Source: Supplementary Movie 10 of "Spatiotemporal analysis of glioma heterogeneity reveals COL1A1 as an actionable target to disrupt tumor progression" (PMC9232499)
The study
The authors examine how glioma cells are arranged and move in mouse and human tumours, using histology, gene expression and live imaging of brain slices and living mice, and test what the collagen gene Col1a1 does in tumour cells.

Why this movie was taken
It is one of four (Movies 10 to 13) of tumours with Col1a1 knocked down; Movies 5 to 9 film the tumour border without that knockdown. GFP-positive NPAshCOL1A1 mouse glioma cells (NRAS-G12V, with shRNAs against p53, Atrx and Col1a1) were implanted in the striatum of mT/mG mice. About 31 days later the brain was cut into 300 µm slices, kept alive in culture and filmed by confocal microscopy. Green: tumour cells. Red: membrane tdTomato of the host mouse, showing normal brain parenchyma. Single panel, one frame every 10 min for 220 cycles (about 36.5 h). No clock or scale bar visible in the first and last frames.

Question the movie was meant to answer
How do glioma cells with Col1a1 knocked down move in and around the brain tissue, and is there any pattern in their movement?

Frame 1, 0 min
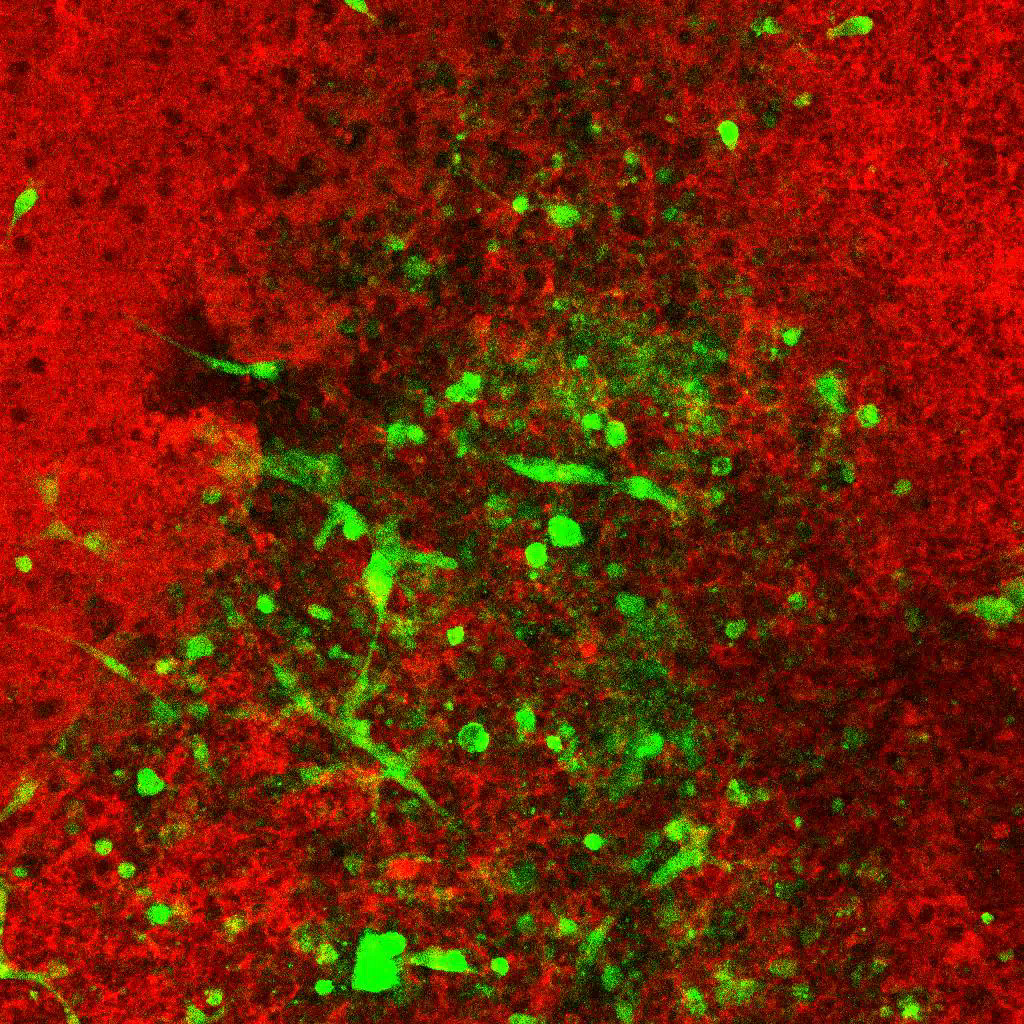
The system is a mouse glioma growing inside living striatum. The tumour cells carry NRAS-G12V, with p53 and Atrx knocked down to favour survival and growth. Infiltrating glioma cells typically extend a leading process, grip matrix or neighbouring cells, then pull the nucleus through tight gaps with actomyosin. Col1a1 encodes a chain of collagen I, which is scarce in normal brain parenchyma, so tumour-made collagen could provide adhesion or align neighbouring cells. The movie asks how cells move, and whether they move together, when they make less of it.

At the start, the tumour is loosely interspersed with host tissue, without a sharp border. GFP-positive cells lie singly or in small groups where host membrane tdTomato is patchy, and a few have entered the denser parenchyma around them, where small dark gaps are probably host cell bodies or nuclei. Some tumour cells are spindle-shaped or branched with long processes, a form suited to migration. Several line up end to end or connect in a short oblique chain, perhaps along a vessel or fibre tract, but their axes differ across the tumour. Many others are round: they could be dividing, weakly attached, or injured by slicing. One frame cannot reveal speed or direction.

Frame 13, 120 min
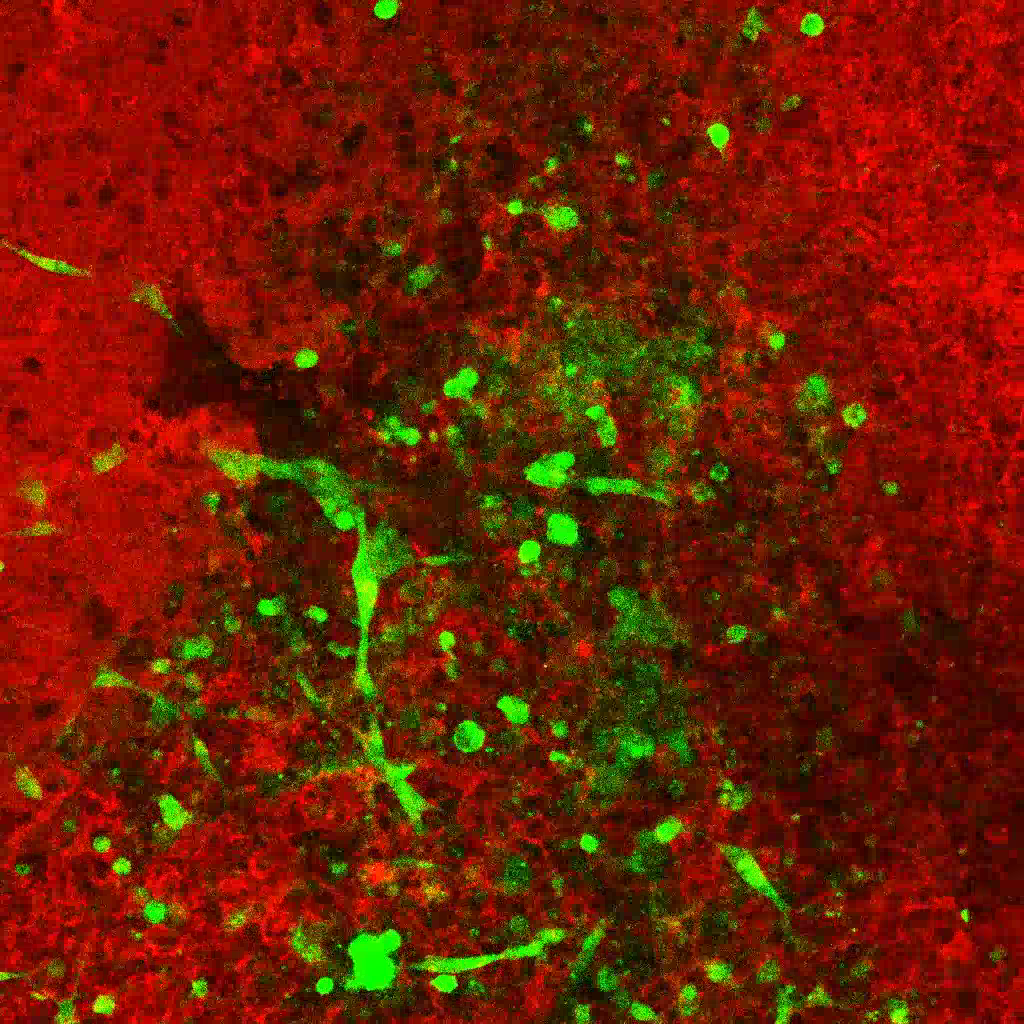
The glioma cells are migrating mostly as individuals, changing shape and contacts within minutes to hours, so losing Col1a1 has not abolished motility. The clearest mover, low in the tumour, starts broad and branched beside a rounder cell, leaves it behind, then narrows into a spindle behind a long process. That sequence fits polarisation: a leading process probably grips the tissue while actomyosin contraction brings the body forward.

In the gap in the host tissue, a spindle-shaped cell separates from a rounded one and advances the opposite way, to the gap's edge. They could be touching neighbours or daughters; no mitosis is resolved.

Contacts are remodelled rather than uniformly lost. The oblique chain breaks by about 60 min, and its lower cell shortens and forks, while the cells above form a more continuous curved file. Movers head in different directions and most round cells barely shift, so no shared flow is apparent yet. Without a control here, this cannot be attributed to Col1a1 loss.

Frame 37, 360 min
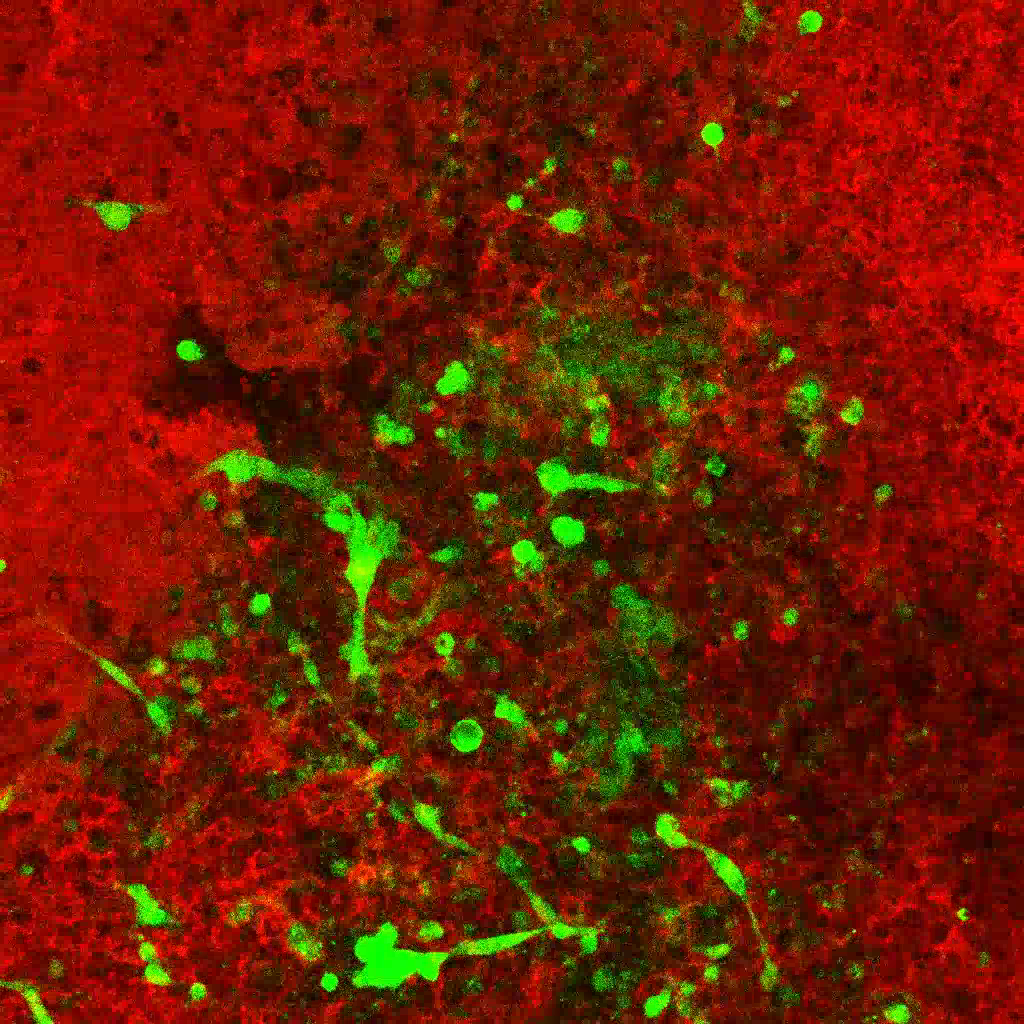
The glioma cells keep migrating singly, but they also join and leave short chains, which suggests that contact with neighbours is transient in many cells and does not stop movement. The forked cell of the oblique chain comes apart: by about 200 min its short arm stays behind as a small separate body while the rest advances and stretches, so the fork was probably two overlapping cells. By about 280 min two bodies are linked by a thin strand, which is gone by 320 min; the leading body then reaches the process extended by the elongated cell beside the large clump. Daughters remain possible, but no mitosis is resolved.

My earlier "left behind" reading needs correcting: the lower mover regains contact with its rounder neighbour. Its body stalls while its thin leading process lengthens, so probing is separate from moving the cell body.

At the gap, a rounded cell crosses along the rim within about two hours and meets two spindles, and the three scatter around 260 min. The crosser goes into the parenchyma, while a spindle rounds up within ten minutes and slips into the gap. It stretches outward again by 350 min, then appears back in the gap, round, at 360 min. That is too fast and reversible for mitotic rounding; it probably lost its front adhesions and recoiled. Farther down, a spindle cell moves inward. The curved file persists and most round cells hardly move, so motion remains local, with no common direction.

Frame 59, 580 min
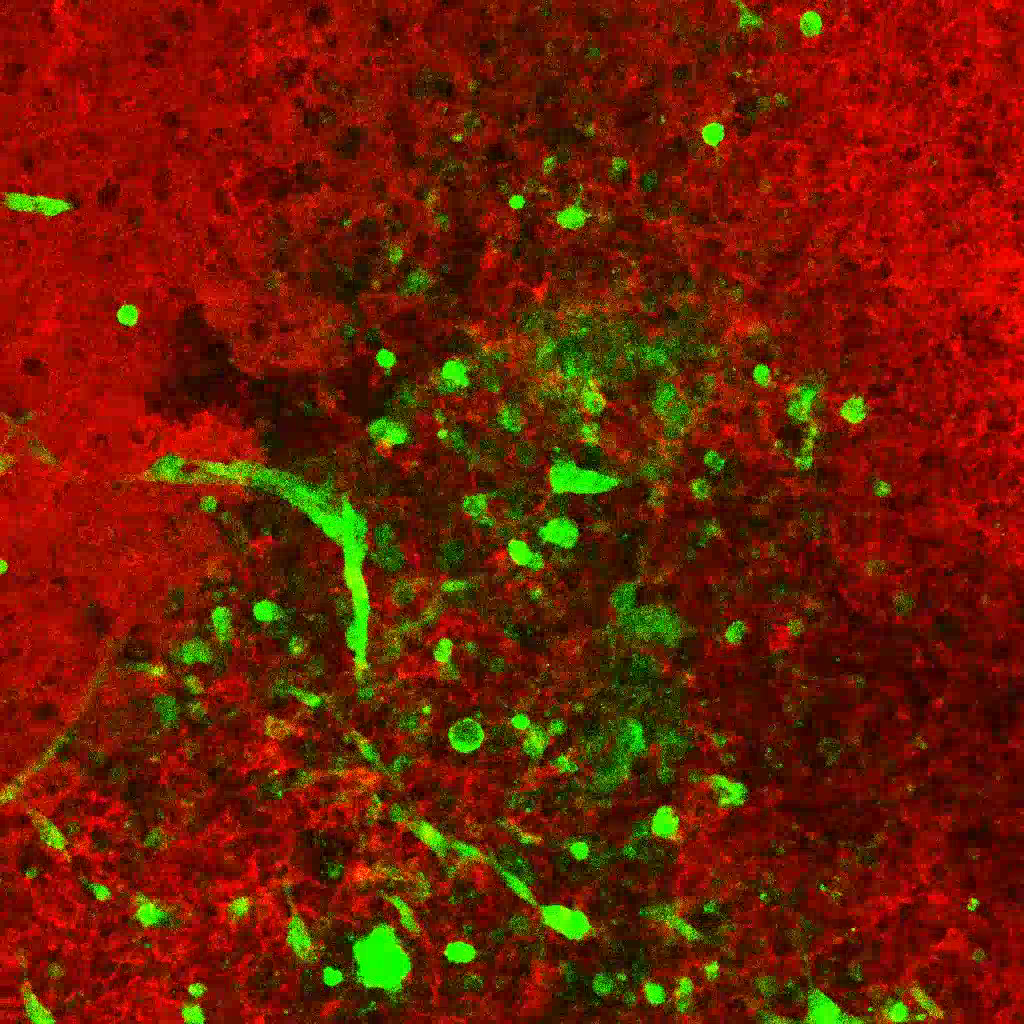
The glioma cells alternate pauses with short bursts of movement, and several on one side now enter denser host tissue. A spindle cell there rounds up, stretches again and advances mostly between 430 and 510 min, then slows. The cell that had recoiled into the gap lengthens briefly around 420 min, leaves between 430 and 470 min and then stays rounded in the parenchyma. It showed short processes as it left, so brief gripping could have pulled it out, and movement without a process is not demonstrated. The curved file extends the same way while its thick middle narrows, consistent with cells spreading along a shared track. Around 510 to 520 min its faint tip parts from it as a small separate cell, so the file also releases cells into the parenchyma.

The lower mover ends its stall: it separates from its rounder neighbour by 430 min and travels the opposite way. This supports probing first, with body traction later, probably by actomyosin. The elongated cell's body shifts away from the large clump, which loses its connection by 540 min and rounds up, while the oblique chain becomes more continuous. Some movement is therefore outward and file-like, but unsynchronised, and most round cells remain still.

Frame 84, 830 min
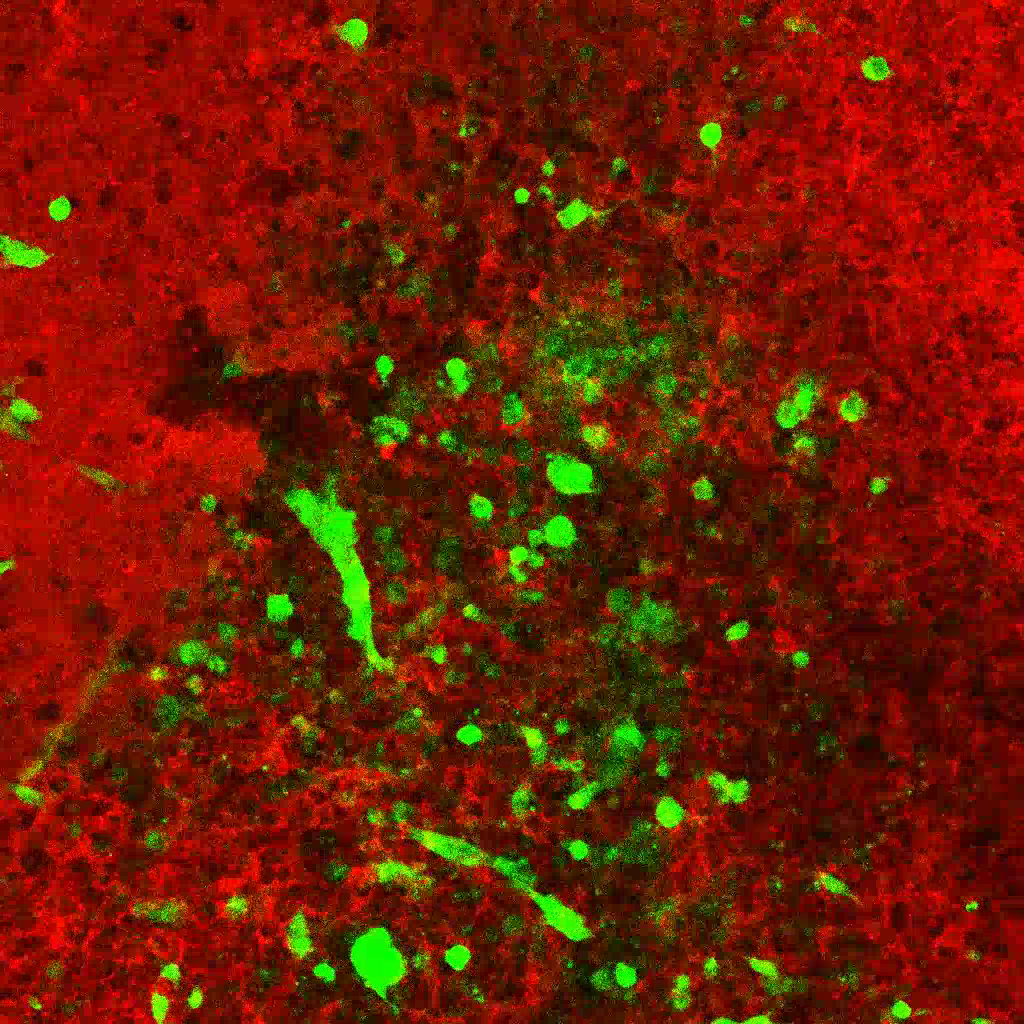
The glioma cells remodel their files by releasing cells as well as by withdrawing. Between about 600 and 640 min a body splits from the outer end of the curved file's arm and moves on into the dense parenchyma, lining up with thin cells arriving there, while a rounder body beside it merges back into the file. The remaining arm, joined to the departed cells by a thin strand until about 740 min, then pulls back; its body thickens beside the gap while the opposite end barely moves. Outer adhesions probably released and contraction drew this part back, so the earlier spreading along a track was partly reversed and partly turned into single-cell invasion.

The oblique chain parts from its end cell by 620 min. An upper spindle slides down the same line and joins it by 700 min, and the chain is relinked by 750 min, so a shared local guide is probable there.

The rounded cell that left the gap elongates around 680 min and meets the parenchymal spindle near 750 min; by 830 min a round and a wedge-shaped cell lie apart. Rounding was therefore a pause. Meanwhile a faint cell slips from the parenchyma into the gap by about 800 min.

Inside the tumour, one swollen round cell abruptly shrinks and another breaks into lobes, possibly dying or blebbing. Movement remains local, without shared flow.

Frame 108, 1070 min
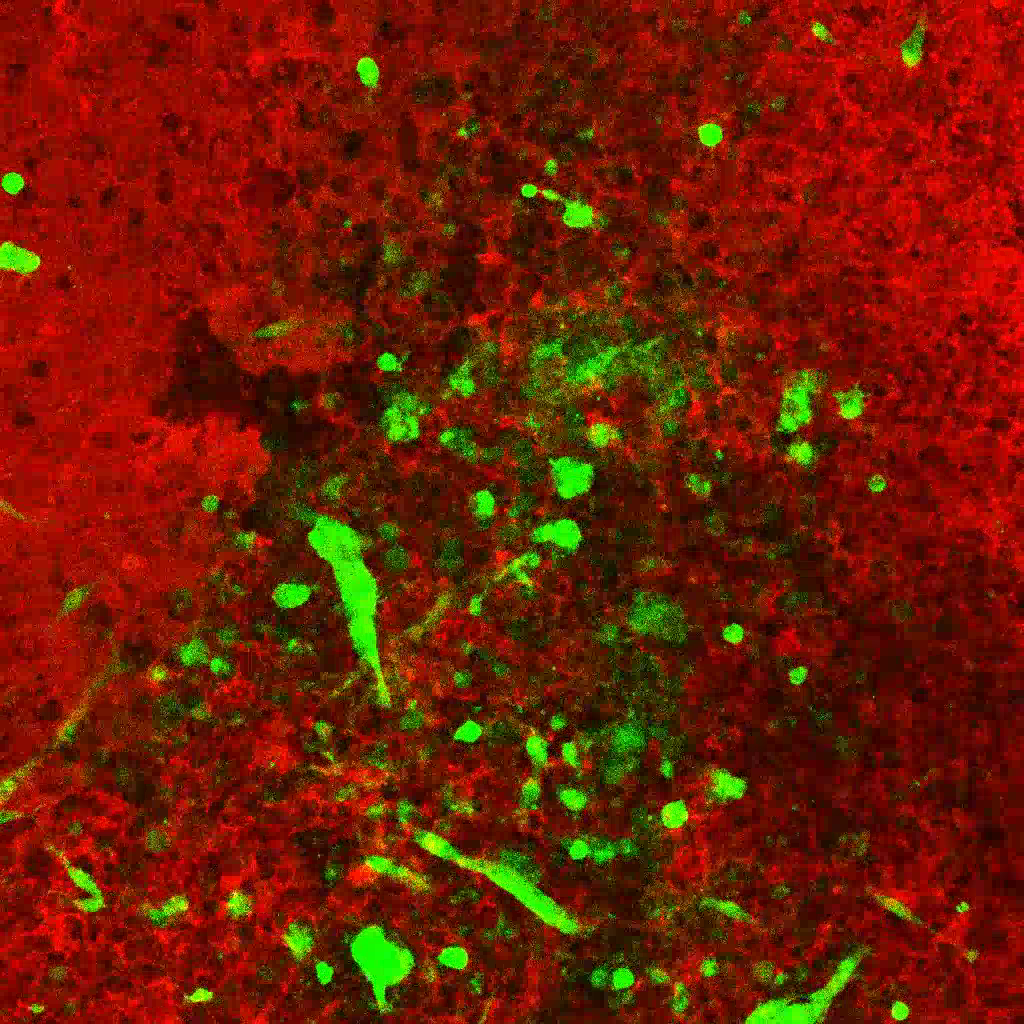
The glioma cells repeatedly reverse direction, and one meeting ends with both cells leaving. A parenchymal cell stretches toward the gap while the faint cell that had just entered the gap follows its rim back toward the parenchyma as a spindle. Their processes meet or overlap around 950 to 990 min, then the first turns back outward and the other returns along the rim. This resembles contact inhibition of locomotion, though different depths or mistaken identities between frames could mimic it.

The curved file keeps withdrawing from the gap while its opposite tip lengthens into a thin process toward the tumour interior, so its polarity has probably switched.

In the oblique chain, the lower cell sends a process backward around 950 min, the upper cells overlap it, and by 1030 min they form one continuous body. The far tip does not advance, so the chain compacts rather than migrates.

A lobed cluster in the tumour spreads along a faint strand by 1070 min, which weakens my suggestion that it was dying. At the lower border a large cell or group pushes a broad process outward from about 910 min. Most round cells stay put.

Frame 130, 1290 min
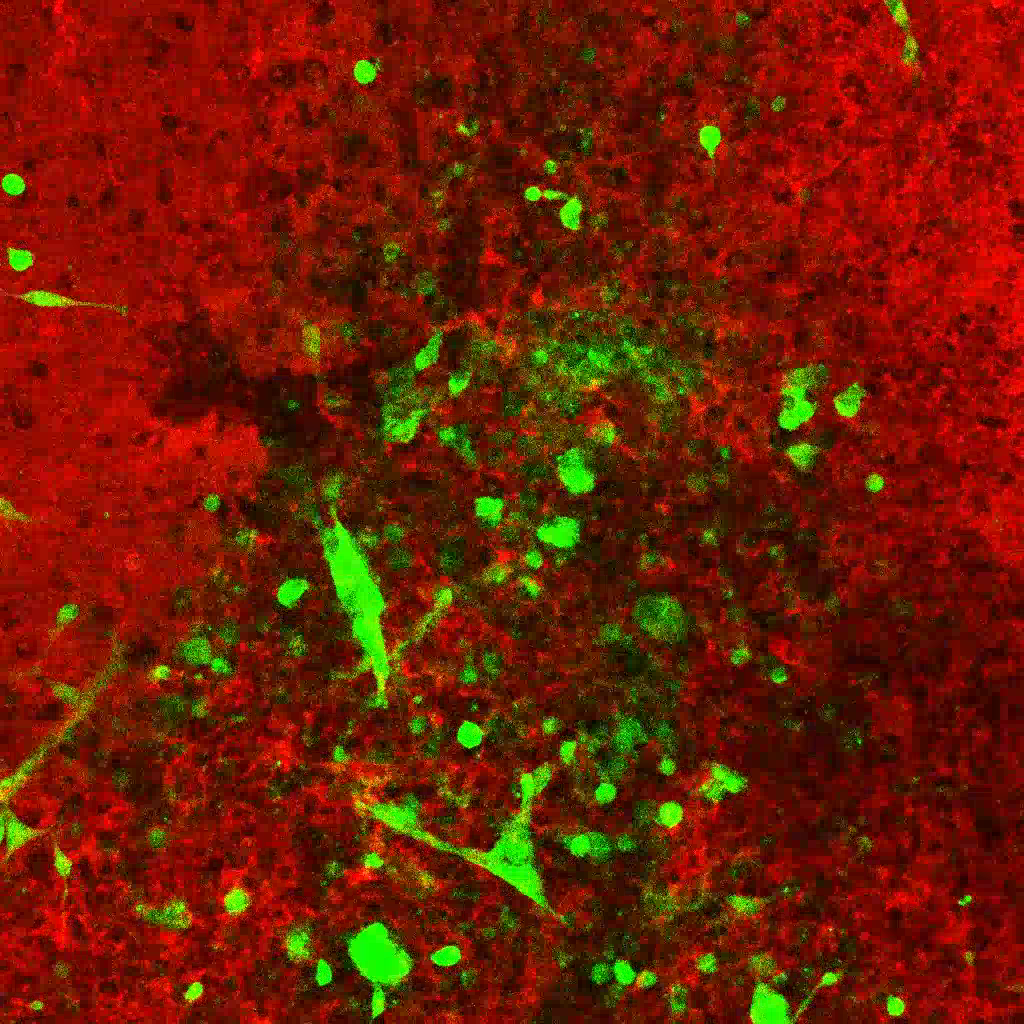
The glioma cells are rebuilding their contacts again: the oblique chain recruits a neighbouring group and changes polarity. Small cells above the chain elongate and touch it by about 1250 min; by 1290 min they form one branched body. Meanwhile the chain's inner end stretches backward and its far tip thins and slips back slightly. Probably traction moved to the new adhesions, although fusion and simple overlap cannot be told apart here.

The curved file tapers at both ends. Its body still creeps inward, more slowly than before, as the end nearer the gap draws in and leaves a thin process behind, while its inner tip does not advance. Inward polarity therefore seems to persist but weaken, with the body catching up with an anchored tip and the process toward the gap perhaps acting as a brake.

In the left parenchyma, a clump separates between 1180 and 1220 min into a round cell and a spindle, which sends a long process toward the gap while its body barely moves. No mitosis is resolved. The broad process at the lower border withdraws, leaving a thin strand with a bulb. Most round cells stay put, and no shared direction emerges.

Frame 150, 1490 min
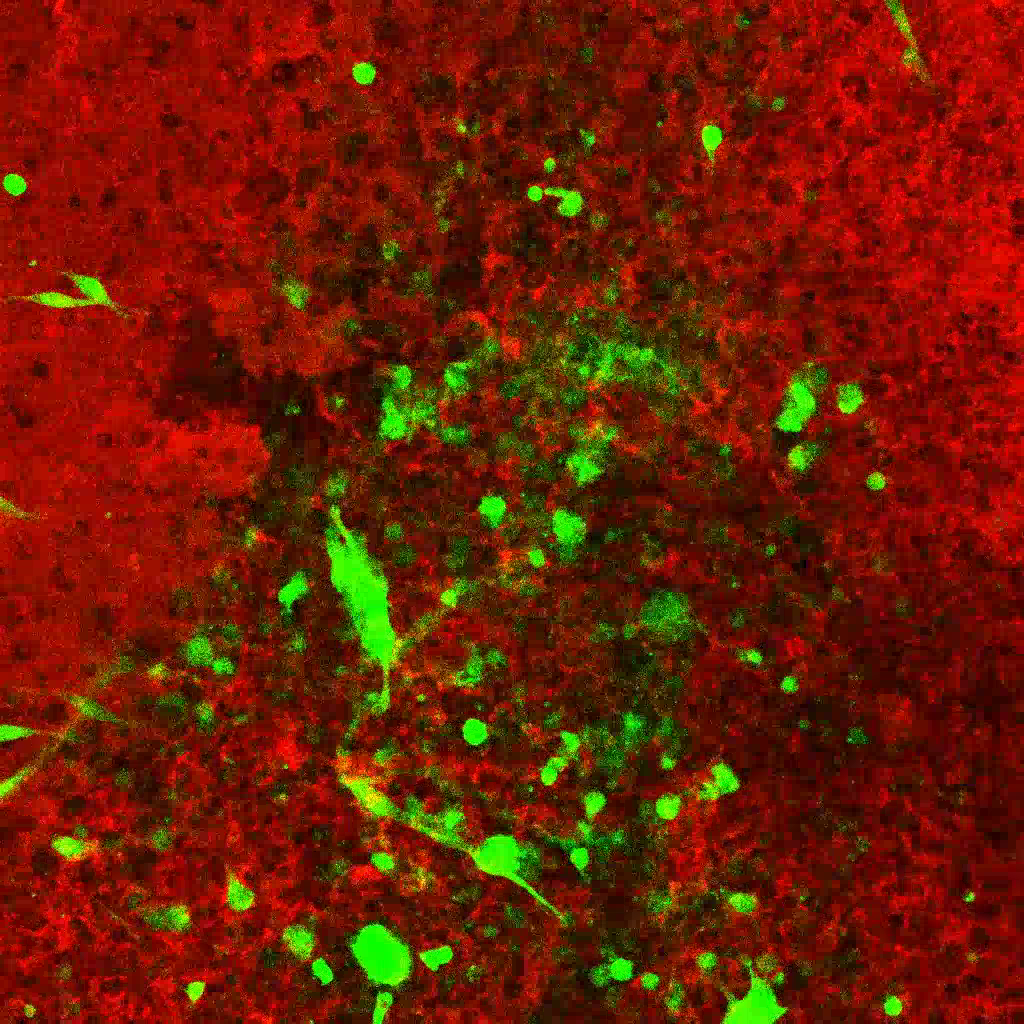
The glioma cells are again trading contacts, and one follows another's path before joining it. In the left parenchyma, the round cell advances toward the gap, fastest between about 1320 and 1360 min, beside the process of the nearly stationary spindle. It stops near 1390 min, slips back slightly and elongates against the spindle by 1490 min. The process or a shared tissue track probably guided it, with adhesion following, though depth could mimic contact.

The oblique chain loses its branch by 1320 min, so my "recruits" was too strong: that contact was brief. Its swollen body then rounds and draws back while the outer tip stays put on a thin process, consistent with contraction against an anchored tip. The inner end stretches farther backward.

The curved file has now almost stopped: its body shifts by only about 2% of its length in 200 min and it keeps a thin process at each end, which fits balanced pulling from both sides. A faint spindle leaves the gap into adjoining parenchyma and rounds up after 1460 min. At the lower border, the bulb-tipped strand draws back into its parent body. Most round cells remain in place, and the movers still share no direction.

